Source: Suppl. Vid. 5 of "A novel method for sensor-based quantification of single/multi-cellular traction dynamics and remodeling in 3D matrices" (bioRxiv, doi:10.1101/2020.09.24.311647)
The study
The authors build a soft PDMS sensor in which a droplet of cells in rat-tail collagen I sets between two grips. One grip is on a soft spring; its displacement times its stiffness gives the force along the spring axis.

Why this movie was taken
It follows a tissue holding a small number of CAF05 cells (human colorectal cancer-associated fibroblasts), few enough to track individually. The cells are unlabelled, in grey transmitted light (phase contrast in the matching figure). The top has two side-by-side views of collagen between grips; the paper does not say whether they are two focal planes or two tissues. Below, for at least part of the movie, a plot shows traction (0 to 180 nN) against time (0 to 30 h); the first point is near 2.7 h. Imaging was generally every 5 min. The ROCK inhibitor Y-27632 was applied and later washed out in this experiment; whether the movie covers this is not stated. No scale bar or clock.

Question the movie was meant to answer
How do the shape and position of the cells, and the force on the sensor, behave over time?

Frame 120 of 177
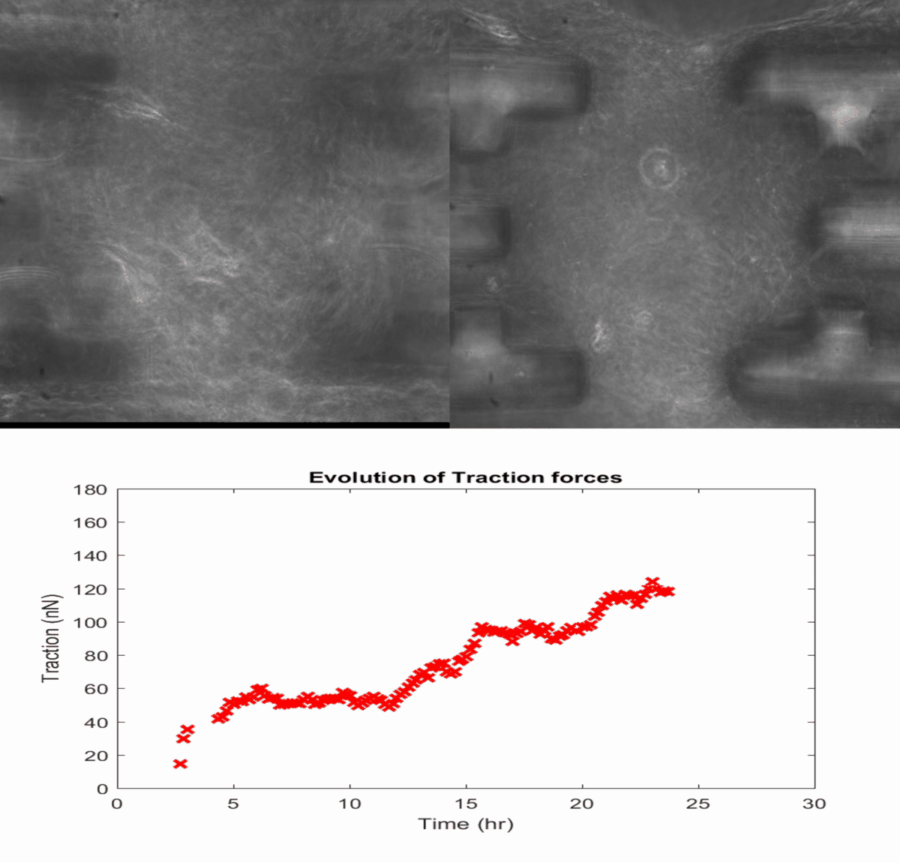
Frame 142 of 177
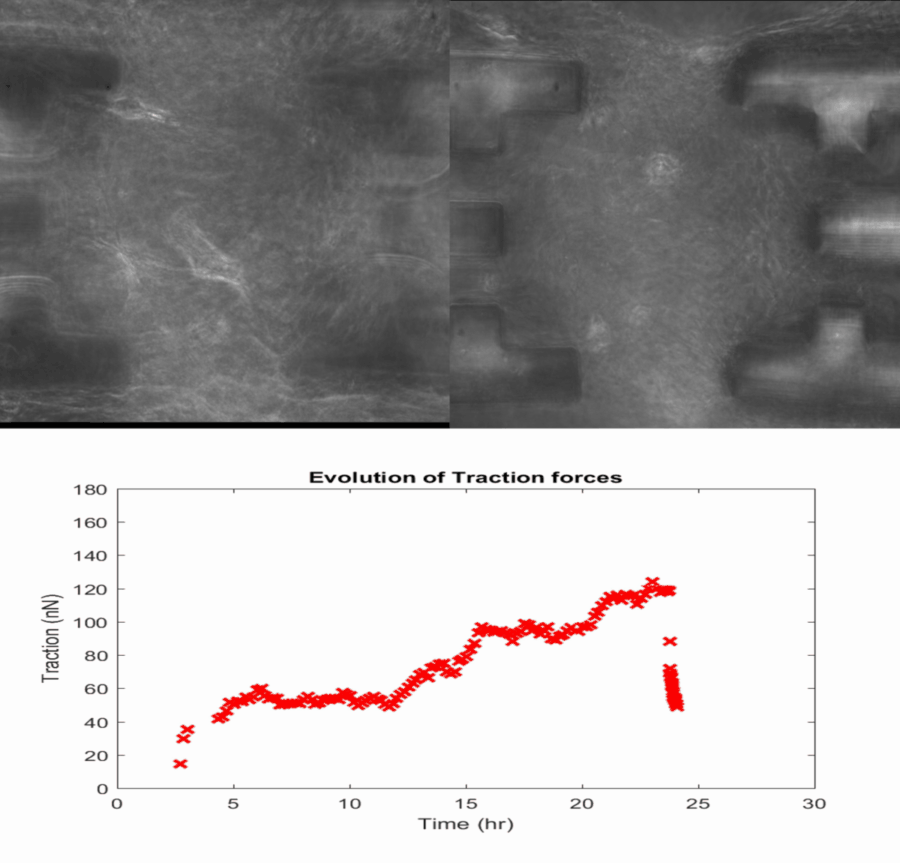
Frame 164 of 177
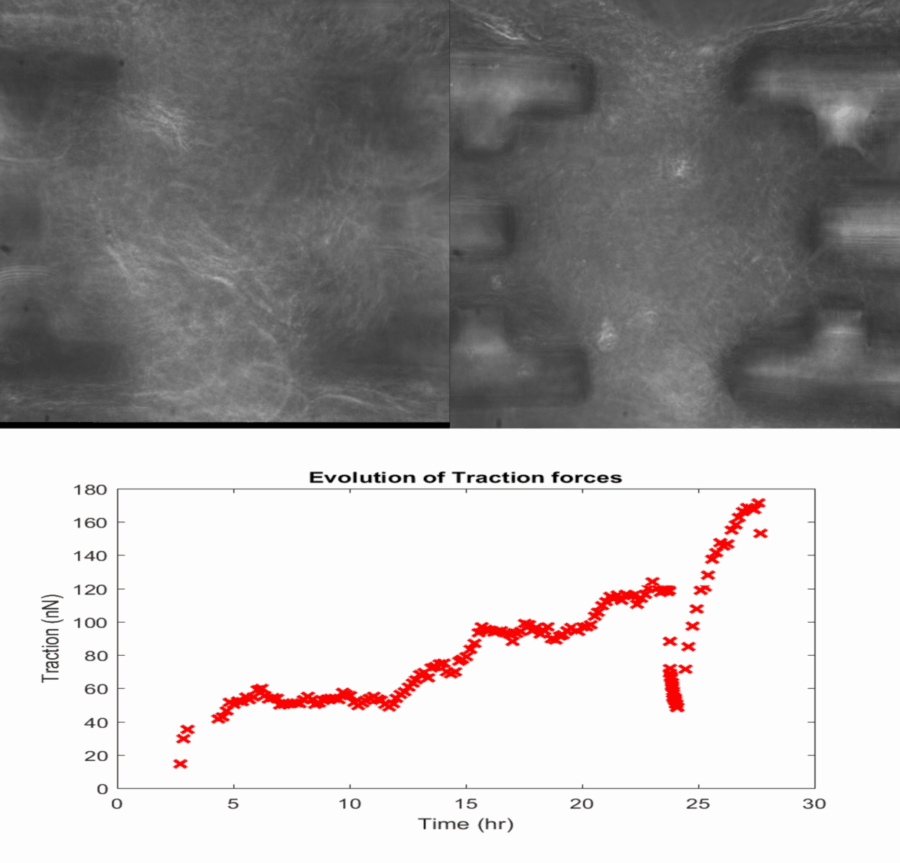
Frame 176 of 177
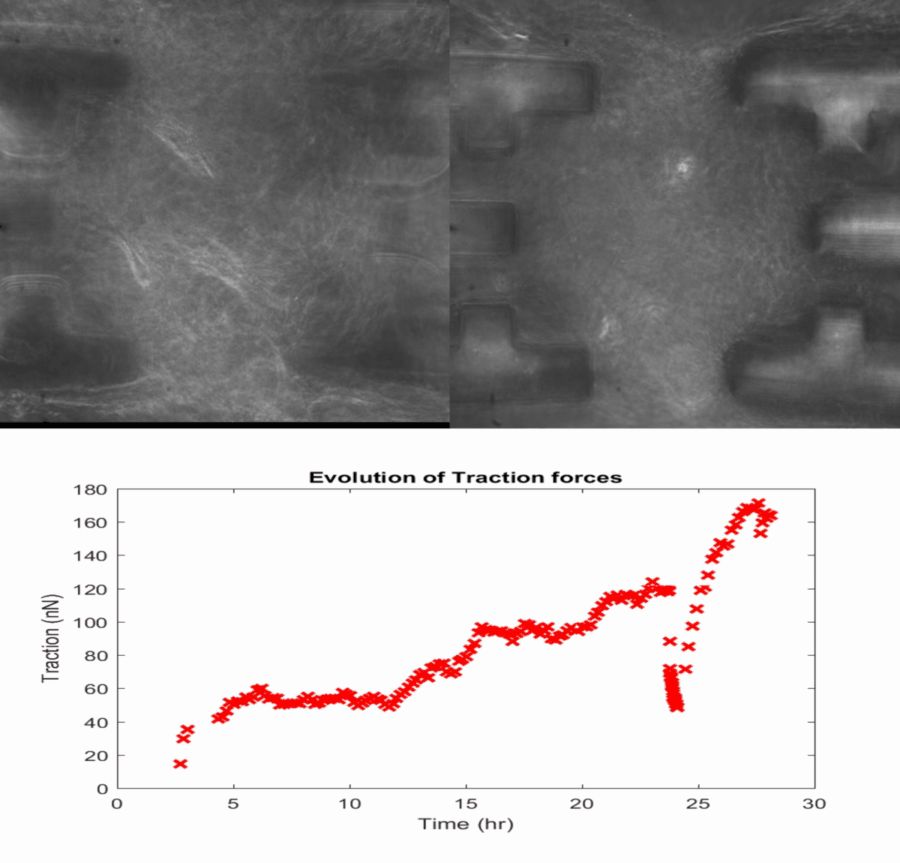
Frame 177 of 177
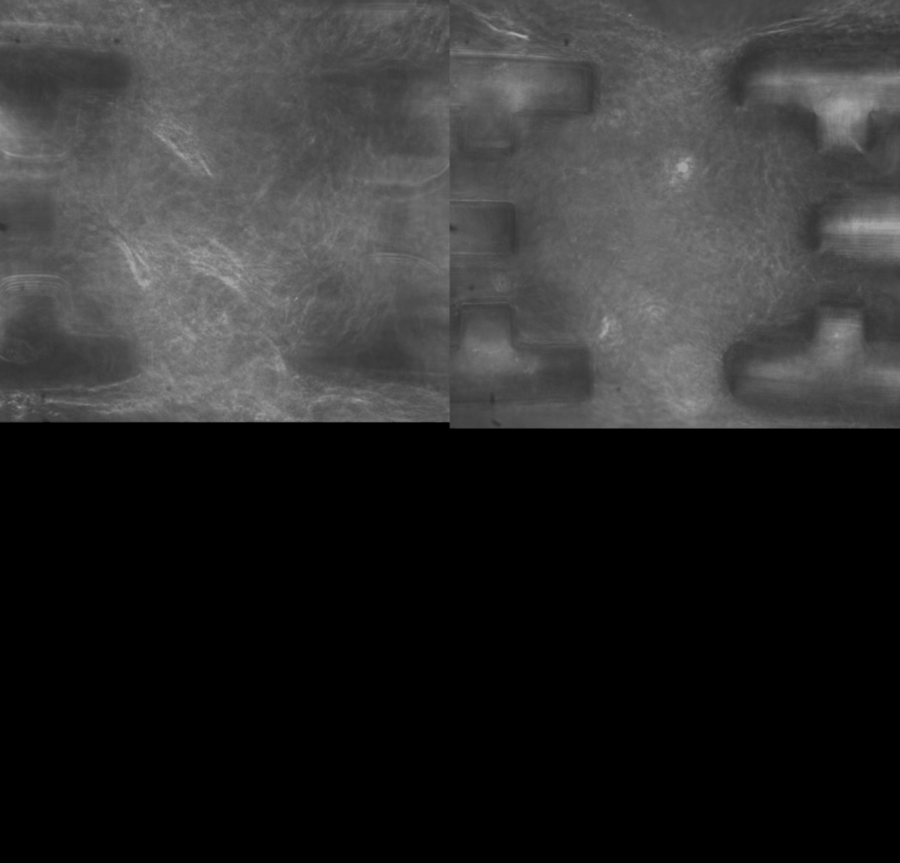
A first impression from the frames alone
Force rebounds several times faster than it was ever built and passes its earlier level by about 40%. Seen: traction goes from about 49 to 119 nN in roughly an hour, then to about 171 nN by 27.6 h and about 164 nN at 28.1 h. Reaching 119 nN the first time took about 20 h, and even the steep rise near 15 h was clearly slower. The moving grips advance in the views, so the gel really shortens. Known: ROCK inhibition is reversible. Inference: the slow first build-up was probably limited by spreading, adhesion and collagen remodelling, not by motor activation. After washout the cells are already elongated on organised collagen, so motor reactivation alone can load it quickly. Rebound Rho signalling, fresh medium or serum could cause the excess.

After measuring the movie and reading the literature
Cell pull rebounds past baseline after drug washout
In one tissue, when a drug that relaxes cell contraction was washed out, a few tumour-associated fibroblasts regained their full pull in about an hour and then pulled roughly 40% harder, as the authors already report and plot.

The main limits come first: this is one washout in one tissue, with no exchange-only control, no repeat, and no myosin or Rho readout. The cause therefore cannot be tested here.

The rebound itself is real. Before the drug the force was steady at 118 ± 3 nN. It fell to 47 nN, was back at 119.5 nN by 25.07 h, about an hour after the minimum, peaked at 172 nN at 27.6 h and averaged 165 nN after 27 h, an excess of about 40%. The steepest hour of recovery, 70 nN/h, is three times the steepest earlier hour after 4 h (23 nN/h). One fact goes against the reader's wording: the first three points of the experiment also rise at about 65 nN/h, so "faster than ever built" is too strong, though those points may be settling.

The pictures agree with the plot. In the right view, three of three edges of the moving grip finish further in than before the drug, in frames with the same focus. A pre-drug calibration predicts 181, 168 and 186 nN at the end, against about 170 plotted. The check is imperfect: one of two edges on the opposite grip tracks unstably, the left view was too unclear to use, and slow drift of the spring is not excluded.

Reversal of ROCK inhibition is the simplest account of the fast return: cells appear elongated through the drug period, so motors could reload an existing scaffold. This is inference. Some of the change may be mechanical, because 47 nN were lost within minutes of adding drug and the first 25 nN returned across the washout gap.

The reader's further idea, that the first build-up was slow because of spreading and remodelling, is weakened by one untreated fibroblast in the same paper. Already elongated, it stayed near 17 nN and then jumped to about 42 nN within an hour, as its sensing grip moved. That is about 30 nN/h for one cell, against about 18 nN/h per cell in the rebound if four cells share the force equally. The final 43 nN per cell is also within the ~50 nN reported for one cell.

Why force exceeded baseline is unknown; fresh medium, an upward trend and Rho feedback all remain open.

The authors already plot this curve (Fig. 5B) and write that force returned in about one hour and rose for two more. They omit the percentage, the rate comparison and the cause. In the nearest other paper, fibroblast microtissues relaxed by osmotic pressure regain their initial force in about 60 min, with no overshoot in the passages read. The finding is sound but already reported; a drug-induced higher tension level remains untested.

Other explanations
1. Medium/serum or mechanical stimulus from the exchange (about 45% as main cause of the excess). For: excess follows exchange. Against: nothing measured; no control in either direction.
2. Rho/ROCK-myosin feedback rebound (about 20%). For: myosin inhibits GEF-H1/Rho in U2OS cells. Against: no readout; that feedback acts over minutes, the excess builds over 2-3 h.
3. Coincident endogenous rise (about 20%, may overlap 1). For: steps at 12-16 h and 20-21 h; the single-CAF surge. Against: timing locks to washout; smooth exponential; earlier steps here are three times slower.
4. Collagen change during or after the drug (about 10%). For: collagen is nonlinear. Against: authors find only very slight stiffening by 28 h (Fig. 5D), and force is read from spring displacement.
5. Sensor, focus or plot artefact (about 5%). For: focus changes in the drug period; one opposite-grip edge tracks unstably. Against: same-focus grip tracking shows the excess in 3 of 3 edges. Slow spring or thermal drift is not excluded.

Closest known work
Nearest is the source preprint, 10.1101/2020.09.24.311647 (opened): same event in text and figure. Left as new: only the percentage, the 3-fold rate ratio and the grip-position check.
- PMC12187822 (opened): collagen microtissues on PDMS pillars. Osmotic compression relaxes force in about 15 min (8.4 to 5.5 µN); after removal it returns to its initial level in about 60 min. Same: fast loss, about 1 h return. Differs: osmotic, not ROCK; no overshoot in the passages read.
- PMC7710677 (opened): myosin negative feedback on Rho through GEF-H1 in U2OS; mechanism only, no washout force.
- PMC9343955, PMC10177551, PMC2808253 (opened): no match for the washout terms searched. PMC6498124 (opened): matches only in references.
A later journal version was not found.

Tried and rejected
- Plot artefact: unlikely, since 3 of 3 grip edges exceed their pre-drug position in the same focus.
- Comparing grip positions across the focus change (frames 131-151): discarded, because the opposite grip's upper edge appears to shift 4-5 px with focus.
- Left view as measuring view: discarded, poor correlation.
- Lower edge of the opposite grip as reference: unstable, not used; the upper edge was used.
- Absolute force from pixels: not attempted; no scale bar, and this sensor's stiffness is not given.
- 'Faster than ever': limited to times after 4 h.
- Ten searches (titles and abstracts only) found no ROCK-washout force overshoot in collagen: weak evidence of absence.

